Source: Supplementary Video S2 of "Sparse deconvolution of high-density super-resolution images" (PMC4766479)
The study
The authors develop SPIDER, an algorithm that estimates where fluorophores lie in images with many overlapping emitters by penalising the number of emitters. They test it on simulations and on live cells.

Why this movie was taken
It shows the algorithm's output frame by frame on a small region of a HEK293-T cell. Mitochondria carry DAKAP-Dronpa, a blinking fluorescent protein targeted to the mitochondrial outer membrane. The cell was filmed with constant 488 nm excitation, 30 ms per camera frame (text: TIRF; a figure legend: epi-illumination). The spots are computed emitter positions, not the raw image; colour on black presumably follows estimated brightness. Single panel, about 4 by 8 µm, computed on a 25 nm grid. Scale bar 1 µm. The description gives 100 frames over 3 s; this file has 50, so its exact timing is unsure. No clock is printed.

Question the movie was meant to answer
Where does the algorithm place emitters in each single frame, and how do these positions compare from frame to frame?

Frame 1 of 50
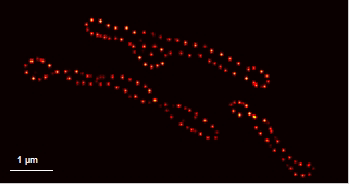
The system is the outer membrane of mitochondria in a living HEK293-T cell. This membrane encloses each tubular organelle, and in cells generally motors, the cytoskeleton, fission and fusion keep reshaping such tubes over seconds to minutes. Here it carries Dronpa, anchored by the DAKAP targeting sequence. Under 488 nm light Dronpa both fluoresces and switches to a dark state, from which some molecules return, so different molecules report the membrane over time. The raw recording of this cell prints its own clock, and its fluctuations match these frames at every 20th exposure. Successive frames here are therefore about 0.6 s apart and the 50 frames span about 30 s; each probably pools most of those 20 exposures. The experiment asks how much membrane shape can be recovered while many emitters overlap.

At the start, enough Dronpa is bright to outline three elongated mitochondrial profiles, about 2.5 to 5 µm long. Computed emitters form paired rows roughly 0.3 µm apart that close around the ends, with few between them. This fits a labelled shell around an unlabelled interior, since a membrane seen edge-on projects more fluorophores per area. The upper mitochondrion has a side bulge, perhaps a short branch; the other two narrow to necks beside rounded swellings. One frame cannot show whether these necks are stable or dividing. The fairly even spacing of the spots, about 0.2 µm, probably reflects the sparsity penalty, so a spot need not be one molecule.

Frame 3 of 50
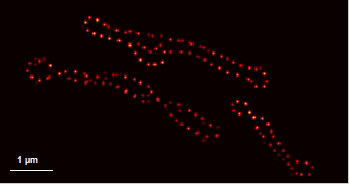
The mitochondria keep their overall form while the emitters computed along their outer membranes rearrange. Three elongated profiles, the side bulge and the narrow necks are in the same places about 1.2 s later, but most spots have shifted along the outlines, as expected if Dronpa molecules blink and noisy, overlapping signals are solved afresh each frame. The spots are generally dimmer than at the start, with some recovery after a low point in the middle frame. Dronpa switching off could explain this, but three frames cannot establish a decay.

The necks' persistence makes them less likely to be single-frame accidents. On the smallest mitochondrion the neck holds some of the brightest spots throughout, probably because opposing membranes lie too close to separate. The gap beside the rounded left swelling was filled in earlier frames, so it is not evidence of fission. Near its left end the upper mitochondrion looks about 0.1 µm narrower. A real constriction is possible, but in a single frame position error is at least as likely.

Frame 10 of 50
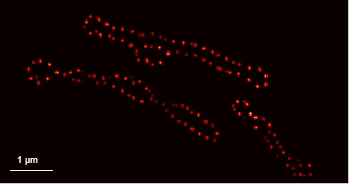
The mitochondria hold their shape over this interval, about 4 s, while the Dronpa signal on their outer membranes fluctuates. The necks of the lower-left and smallest mitochondria persist without visible progress toward division, and emitters again bridge the gap beside the round left swelling. The possible constriction near the left end of the upper mitochondrion has not deepened, which favours position error.

Brightness rises on all three organelles together two frames before this one, by about a quarter, then falls, so the earlier dimming was not a steady loss of Dronpa. Independent blinking should average out over many molecules and pooled exposures. In the raw recording these three mitochondria hold nearly constant brightness relative to the rest of the cell, so the swing is not local to them; illumination, display scaling or the fit are more likely.

The side bulge needs a second look: emitters keep appearing across its mouth, about 0.3 µm below the tube's upper edge. An open branch should have little edge-on membrane there, so a small mitochondrion touching or overlapping the tube is also plausible, though fitting overlapping signals could create this row.

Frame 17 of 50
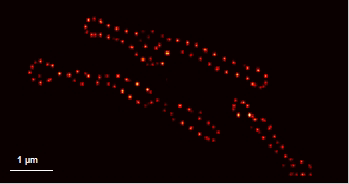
The lower-left mitochondrion begins to shift at one end: over these roughly 4 s the outer edge of its round swelling moves about 0.04 µm toward the shaft, while the ends of the upper mitochondrion stay put. That makes sample drift unlikely, but the step is only a little above frame-to-frame scatter. Emission from Dronpa on all three organelles falls by about 30 percent just after the previous frame and is brighter by this one. A second shared swing again argues against steady photobleaching and against independent blinking alone; illumination or scaling remains possible.

The narrow regions do not progress toward fission. Even in the dim phase, emitters at the smallest mitochondrion's neck stay no farther apart than usual, about 0.25 µm, so the membrane there appears continuous.

At the side bulge, the outer rim and a bright spot at its right junction recur, while emitters across its mouth rearrange and the tube's upper edge there is now faint and broken. This weakens the row across the mouth as evidence for a separate, overlapping mitochondrion: several membranes this close together probably leave the fit ambiguous. A branch and a touching neighbour both remain possible.

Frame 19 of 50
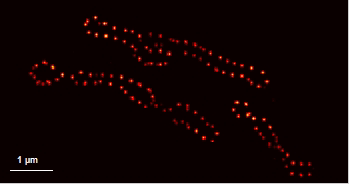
The round swelling of the lower-left mitochondrion continues toward its shaft, its outer edge now about 0.05 µm further in over these two frames, about 1.2 s, while the other organelles keep their form. Emitters computed from Dronpa are rearranged again along all outer membranes. Brightness dips modestly and fully recovers, as in the earlier swings.

At the narrow region near the middle of the lower-left mitochondrion, the emitters now curve around the end of the swelling and continue as a faint single file into the next lobe. This could look like a closing end, but it appears in just one frame and emitters still bridge the neck. More likely, the opposing membranes lie too close to resolve as two rows. The gap beside the round left swelling was partly filled one frame ago, so it is probably signal or fit variation, not scission.

At the side bulge, the tube's upper edge, a row across the mouth and the outer rim are visible together. The upper edge's return means its earlier break was not structural, and makes a touching or overlapping mitochondrion somewhat more plausible again, without excluding a branch.

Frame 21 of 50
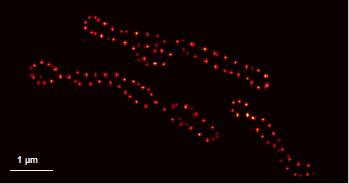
The mitochondria keep their form over another 1.2 s, and the clearest result concerns the middle neck of the lower-left one. The emitters that curved around the end of its swelling have not stayed. In both following frames, scattered Dronpa emitters lead through the neck into the next lobe, so the apparent closing end was probably a single-frame fit and not division. An emitter also sits again in the gap beside the round left swelling, which argues against scission there.

All three organelles dim for one frame and then recover. In the dim frame, the narrow shaft of the lower-left mitochondrion breaks into scattered clusters, then returns as two rows. Fewer photons probably make closely spaced membranes harder to separate.

At the side bulge, emitters across the mouth recur in each frame, roughly in line with the tube's lower edge. This modestly favours a small touching mitochondrion, although their rearrangement leaves a branch possible.

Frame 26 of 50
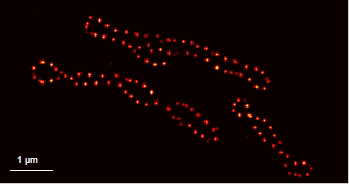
The mitochondria keep their overall form over another 3 s, though the outer edge of the lower-left one's round swelling edges a further 0.04 µm or so toward the shaft. Light from Dronpa on all the outer membranes dips again, then rises sharply on all three between the last two frames, by about 60 percent. This is another shared swing, brighter than at the start of the interval, so cumulative bleaching is still not evident.

The bright frame is a useful test of the doubtful junctions. One frame earlier the round left swelling looked detached; now emitters taper from it into the shaft, as a continuous membrane neck would. The middle neck of this mitochondrion has only a short gap between emitters, about 0.3 µm, little more than the steps seen there before, so there is no evidence of division. The smallest mitochondrion stays single-file just before its lower swelling even with more signal, suggesting a truly narrow neck.

At the side bulge, emitters still cross the mouth while the tube's upper edge is clear. This modestly favours a touching neighbour, but their uneven pattern does not exclude a branch.

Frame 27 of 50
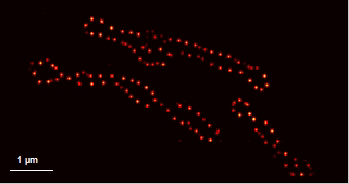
The mitochondria hold their form over this single step, about 0.6 s, while Dronpa emitters are placed anew along their outer membranes. The brightest ones on the lower edge of the upper mitochondrion are replaced by dimmer, more even spots. Dronpa switching off could do this, as could the fit dividing the same light differently. Labelled proteins probably also diffuse some distance in the membrane, but spots cannot be followed as molecules.

The middle neck of the lower-left mitochondrion is now bridged by a single file of emitters, so the short gap one frame earlier was not scission. A file also links the round left swelling to its shaft. Single rows here fit opposing membranes too close to resolve.

At the side bulge, the row across the mouth persists, while the tube's upper edge there becomes faint and doubled. The outer rim is nearly continuous, but its right end still does not visibly join the tube. A touching neighbour remains modestly favoured, not established.

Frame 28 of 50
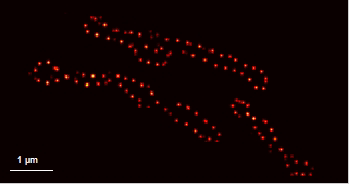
The mitochondria keep their form over this step of about 0.6 s, and overall Dronpa brightness is similar while emitters are placed anew along the outer membranes. The brightest now sit in the narrow shaft of the lower-left mitochondrion. The summed light of the shaft has hardly risen, so the fit gathering nearby light into fewer spots explains this better than extra Dronpa switching on there.

At the side bulge, the right end of the outer rim now turns up to the level of the tube's lower edge, so with the row across the mouth the outline is nearly closed. This fits a small touching mitochondrion, but a branch wall rejoining the tube would also curve this way, so the new rim does not decide between them.

At the middle neck of the lower-left mitochondrion, emitters again curve around the end of the swelling, yet a single file still leads into the next lobe. The swelling probably tapers abruptly there; the persistent bridge argues against division.

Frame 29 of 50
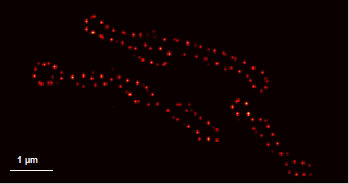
The mitochondria keep their form over this step of about 0.6 s, while Dronpa on their outer membranes emits about 20 percent less light overall. The bright emitters in the shaft of the lower-left mitochondrion have dimmed after one frame, so they do not mark a lasting enrichment of the protein.

At that mitochondrion's middle neck, both edges of the swelling now converge on one emitter before a gap of roughly 0.3 µm. I earlier suggested an abrupt taper, but the end shape varies too much between frames to support that. Two emitters also close the shaft-facing side of the round left swelling, with a gap of about 0.25 µm beyond. Both gaps are hardly wider than the longest steps between emitters through these junctions one frame ago, so sparse signal or fitting explains them better than scission.

At the side bulge, the upturned right end of the rim has largely gone, while emitters across the mouth roughly continue the tube's lower edge. A touching neighbour remains slightly favoured over a branch.

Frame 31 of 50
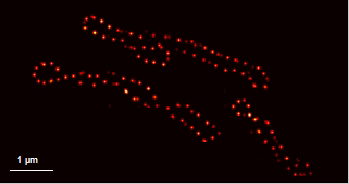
The mitochondria keep their form over these two steps, about 1.2 s, while emission from Dronpa on their outer membranes rises by about 30 percent on all three. The rise reverses the recent dimming, so that was not lasting bleaching.

With more signal, a file of emitters leads from the round left swelling of the lower-left mitochondrion into its shaft, filling the gap of two frames ago. At its middle neck the spacing is only slightly wider than that between neighbouring spots elsewhere. Neither junction is dividing on this evidence; both look like narrow membrane continuities sampled intermittently.

At the side bulge, the right end of the outer rim was open one frame ago and now turns up to meet the row across the mouth, leaving only a short gap on the left. With the tube's upper edge also present, this is among the most complete closed outlines so far. It strengthens the case for a small touching mitochondrion, but a single-frame closure could still come from the fit, so a branch remains possible.

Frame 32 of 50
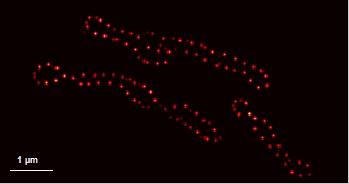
The mitochondria keep their form over this step of about 0.6 s, while Dronpa emission from their outer membranes falls by about 20 percent on all three, another shared dip.

The side bulge changes its apparent connections. Emitters along the tube's lower edge now lead down into the outer rim on the left, closing the short gap of one frame ago, while the rim's right end has opened again and the row across the mouth is sparser. This is closer to a branch wall continuous with the tube, so it weakens the nearly closed outline as evidence for a touching mitochondrion. I would now leave the two explanations about even.

In the lower-left mitochondrion, the narrow shaft resolves into two orderly rows about 0.2 µm apart despite the dimming, so low signal alone does not explain its earlier break-up, as I suggested. Faint emitters bridge its middle neck and a file leads to the round swelling, again giving no sign of fission.

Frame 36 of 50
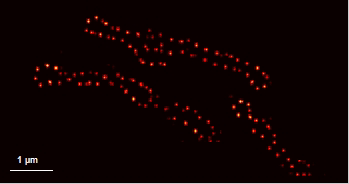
The mitochondria keep their overall form over these four steps, about 2.4 s, but the round swelling of the lower-left one advances again, its outer edge about 0.03 µm nearer the shaft. That brings the shift since the start to roughly 0.2 µm, while the ends of the upper mitochondrion have not moved, so the organelle itself is moving. Dronpa emitters are placed anew along the outer membranes and brightness climbs by about 20 percent, recovering from the previous dip.

At the side bulge, emitters lead from the tube's lower edge into the left of the outer rim in every frame, so that connection is more than a single-frame fit. The right end rises toward the tube midway, then is open again. A branch wall would give the steady left side, but a neighbour touching there could look the same, and the row across the mouth also persists. The two explanations stay about even.

At the middle neck of the lower-left mitochondrion, emitters again curve across the end of the swelling, with a few beyond it toward the next lobe. This closure comes and goes, so it shows no progress toward fission. The neck beside the round left swelling now contains emitters on both sides, which fits a tapering, continuous membrane.

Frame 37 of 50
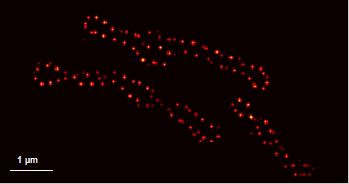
The mitochondria keep their form over this step of about 0.6 s, while Dronpa emitters are placed anew along the outer membranes at similar overall brightness. The bright emitters on the far lobe of the lower-left mitochondrion dim within one frame, yet the lobe's summed light does not fall. The fit therefore probably divided the same light among more spots; neither lasting protein enrichment nor Dronpa switching off is needed.

At that mitochondrion's middle neck, the curve across the swelling's end gives way to a faint file leading into the next lobe, again favouring a narrow continuous membrane over scission. The neck of the smallest mitochondrion again holds its brightest emitter, as expected where opposing membranes merge into one signal.

At the side bulge, the left side still descends from the tube's lower edge into the outer rim, while the right end stays open and emitters cross the mouth. Branch and touching neighbour remain about equally plausible.

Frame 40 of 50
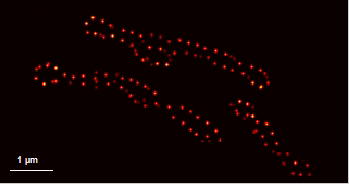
The mitochondria keep their form over these three steps, about 1.8 s, while light from Dronpa on their outer membranes falls for two frames and then recovers on all three. This is another shared swing, with no sign of lasting bleaching.

The side bulge gives the most informative frame. Its outer rim now curls up on the right to the tube's lower edge, while the left side still descends from it, so the rim runs from the tube and back with little interruption. That is what the wall of a short side branch would look like. A few emitters still cross the mouth, however, where a branch should be open, and the right side has closed before without lasting. A touching neighbour therefore remains possible.

At the middle neck of the lower-left mitochondrion, emitters link the lobes in each frame, now with slightly wide spacing, again without progress toward fission. The smallest mitochondrion's brightest neck signal persists, then divides between close emitters, probably a different fit of the same narrow membrane.

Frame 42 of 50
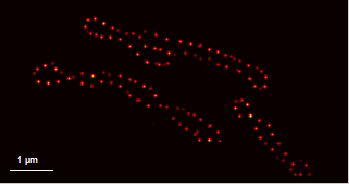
The mitochondria keep their form over these two steps, about 1.2 s, while light from Dronpa on their outer membranes dips for one frame and partly recovers on all three, another shared swing.

The side bulge loses the near-complete wall I described two frames ago. Its right end has opened again, while the left side still descends from the tube's lower edge and emitters cross the mouth in line with that edge. The closed rim therefore adds little support for a branch; branch and touching neighbour stay about even.

In the lower-left mitochondrion, emitters converge from the round swelling onto a point before the shaft widens into two rows, as a narrow, continuous membrane neck would. A single file links the lobes at the middle neck in both new frames, again without signs of fission. The smallest mitochondrion's neck keeps a bright emitter even in the dim frame, consistent with opposing membranes merging into one signal.

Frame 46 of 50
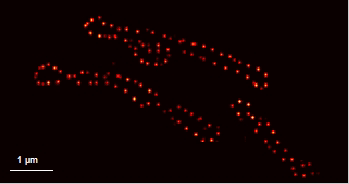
The mitochondria keep their form over these four steps, about 2.4 s, and the round swelling of the lower-left one no longer advances. Dronpa emitters are placed anew along the outer membranes, and brightness rises unevenly to about 30 percent above the start of the interval.

The side bulge now gives a fuller closed outline. In the last three frames a row across its mouth reaches its right side; in the first two of these a gap of about 0.25 µm still separates that side from the outer rim, and only in the newest frame is the right wall nearly continuous. The tube's upper edge is also present, so a small mitochondrion touching the tube becomes modestly favoured over the even split I left earlier. The left side still descends from the tube's lower edge, though, as a branch wall would, and extra emitters now fall inside the bulge. Those could be membrane above or below its interior, or crowded signals divided differently by the fit.

In the lower-left mitochondrion, emitters keep linking the lobes at the middle neck and the round left swelling to its shaft, so neither junction progresses toward fission.

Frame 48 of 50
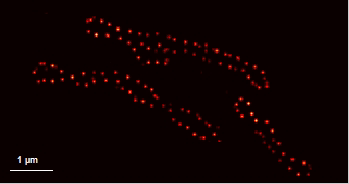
The mitochondria keep their form over these two steps, about 1.2 s, while Dronpa emitters are placed anew along their outer membranes and overall brightness falls by about 15 percent.

At the middle neck of the lower-left mitochondrion, emitters close around the end of the swelling for one frame, leaving a gap of about 0.3 µm, then lead across it again. As before, this looks like a narrow continuous membrane sampled intermittently, not scission. Emitters from both edges of the round left swelling also converge toward the shaft, as a tapering neck would.

At the side bulge, the extra interior emitters thin out and those remaining now lie mostly in a row across the mouth, so they were probably a passing division of crowded signal. That row, the rim and the tube's upper edge appear together, keeping a touching neighbour modestly favoured. The left side still descends from the tube, however, and the right wall is less continuous, so a branch remains possible.

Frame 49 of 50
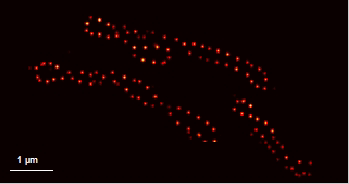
The mitochondria keep their form over this step of about 0.6 s, while Dronpa emitters are placed anew along their outer membranes. Each organelle gains about 10 percent in light, but the side bulge and left end of the upper mitochondrion gain roughly 25 to 30 percent while the rest of that tube is unchanged. Local Dronpa switching or a different division of light by the fit could contribute.

At the side bulge, this brighter signal gives one of the clearest closed outlines so far. Evenly spaced emitters cross the mouth, turn down the right side and return along the outer rim, around an almost empty interior. A small touching mitochondrion would look like this, and remains modestly favoured. Yet the same row lies where the tube's lower edge should be and joins it on the left, so one row may represent two membranes, and a branch is not excluded.

In the lower-left mitochondrion, emitters again span the middle neck and link the round swelling to its shaft, without progress toward fission.

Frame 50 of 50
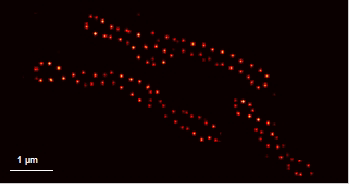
The mitochondria keep their form through the last step, about 0.6 s, while Dronpa emitters are placed anew along their outer membranes. The bright emitters at the side bulge dim within one frame, so they did not mark lasting protein enrichment.

The bulge's compact closed outline from one frame ago also changes. Its right side now slopes outward to the tube's lower edge, and its left side still descends from it, as the wall of a broad branch would. Yet a row still crosses the mouth beneath a clear upper edge. I would withdraw the modest preference for a touching neighbour; the movie leaves both explanations open.

In the lower-left mitochondrion, emitters cross the swelling before its middle neck, but others continue through to the next lobe, and those beside the round swelling remain closely spaced. No neck has progressed toward fission over the roughly 30 s. The one clear change of form is that the round swelling ends about 0.2 µm nearer its shaft than it began. Otherwise the organelles' outlines recur while individual spots do not, so repeated frames report membrane shape better than any single one.

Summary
The mitochondrial outer membrane encloses each organelle, and DAKAP-anchored Dronpa reports it as paired rows of computed emitters that close around the ends. Matched to the raw recording of the same cell, which prints a clock, the frames lie 0.6 s apart and span about 30 s, not 3 s. Three elongated mitochondria kept their overall forms while emitters were placed anew in nearly every frame. Brightness swung repeatedly on all three organelles together, without net decline over 30 s. Their light relative to the rest of the cell stayed nearly constant in the raw recording, so illumination, scaling or the fit explains the swings better than independent Dronpa blinking.

In the lower-left mitochondrion, the round swelling moved about 0.2 µm toward the shaft and about 0.1 µm sideways, mostly between frames 10 and 36. The raw recording shows the same shift, and the upper mitochondrion's ends stayed put, so it is neither drift nor fitting error. The far tip moved only about 0.05 µm, in the same direction.

The necks showed no progress toward fission: the widest step between emitters through each junction stayed between about 0.2 and 0.33 µm throughout. The upper mitochondrion's side bulge persisted, but whether it is a branch or a touching neighbour stayed unresolved.

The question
The movie answers partly. In each frame the algorithm places emitters mainly along mitochondrial edges, leaving most interiors sparse. Each frame resembles a run of about 16 to 20 raw exposures, so it probably reports a pooled block, not one 30 ms exposure. Frames 1, 21, 31, 40 and 50 share the same three outlines, apart from the slow displacement, although individual spots do not persist in place. Positions are therefore reproducible as membrane contours but not as trackable molecules. Agreement is weakest where membranes crowd: the side bulge (frames 31, 40, 49 and 50), the middle neck (frames 28 to 31) and the narrow shaft. The far tip is cut off along a straight line, probably by the edge of a fitting patch. The raw images confirm the slow motion and steady light at the middle neck, but are too blurred to establish the accuracy of single spots.

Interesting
1. The round swelling moves toward its shaft as a unit: its inner side advances too, by about 0.15 µm, and the thin neck between it and the shaft gets shorter. The mitochondrion may be shortening or bending, perhaps through slow cytoskeletal pulling or membrane tension. At roughly 10 nm per second this is far slower than usual motor-driven runs. I am sure of the displacement and unsure of the cause. Longer filming with labelled microtubules and actin, with and without nocodazole or latrunculin, would test cytoskeletal involvement.

2. Narrow necks persist for 30 s between wider lobes. They could be stable constrictions, ER contacts, where fission and fusion machinery gather in other cells (PMC9725753), or early Drp1 sites. I am fairly sure they recur and that no division is seen; their identity is a guess. Co-imaging ER and Drp1 over minutes, with a matrix marker to test continuity, would help.

3. The side bulge persists, with emitters across its mouth. It could be a branch, or a small mitochondrion docked before fusion. I favour neither. Three-dimensional super-resolution would show the membrane's shape, and photoactivated matrix GFP entering the bulge would show a shared interior; no entry would favour a separate neighbour.

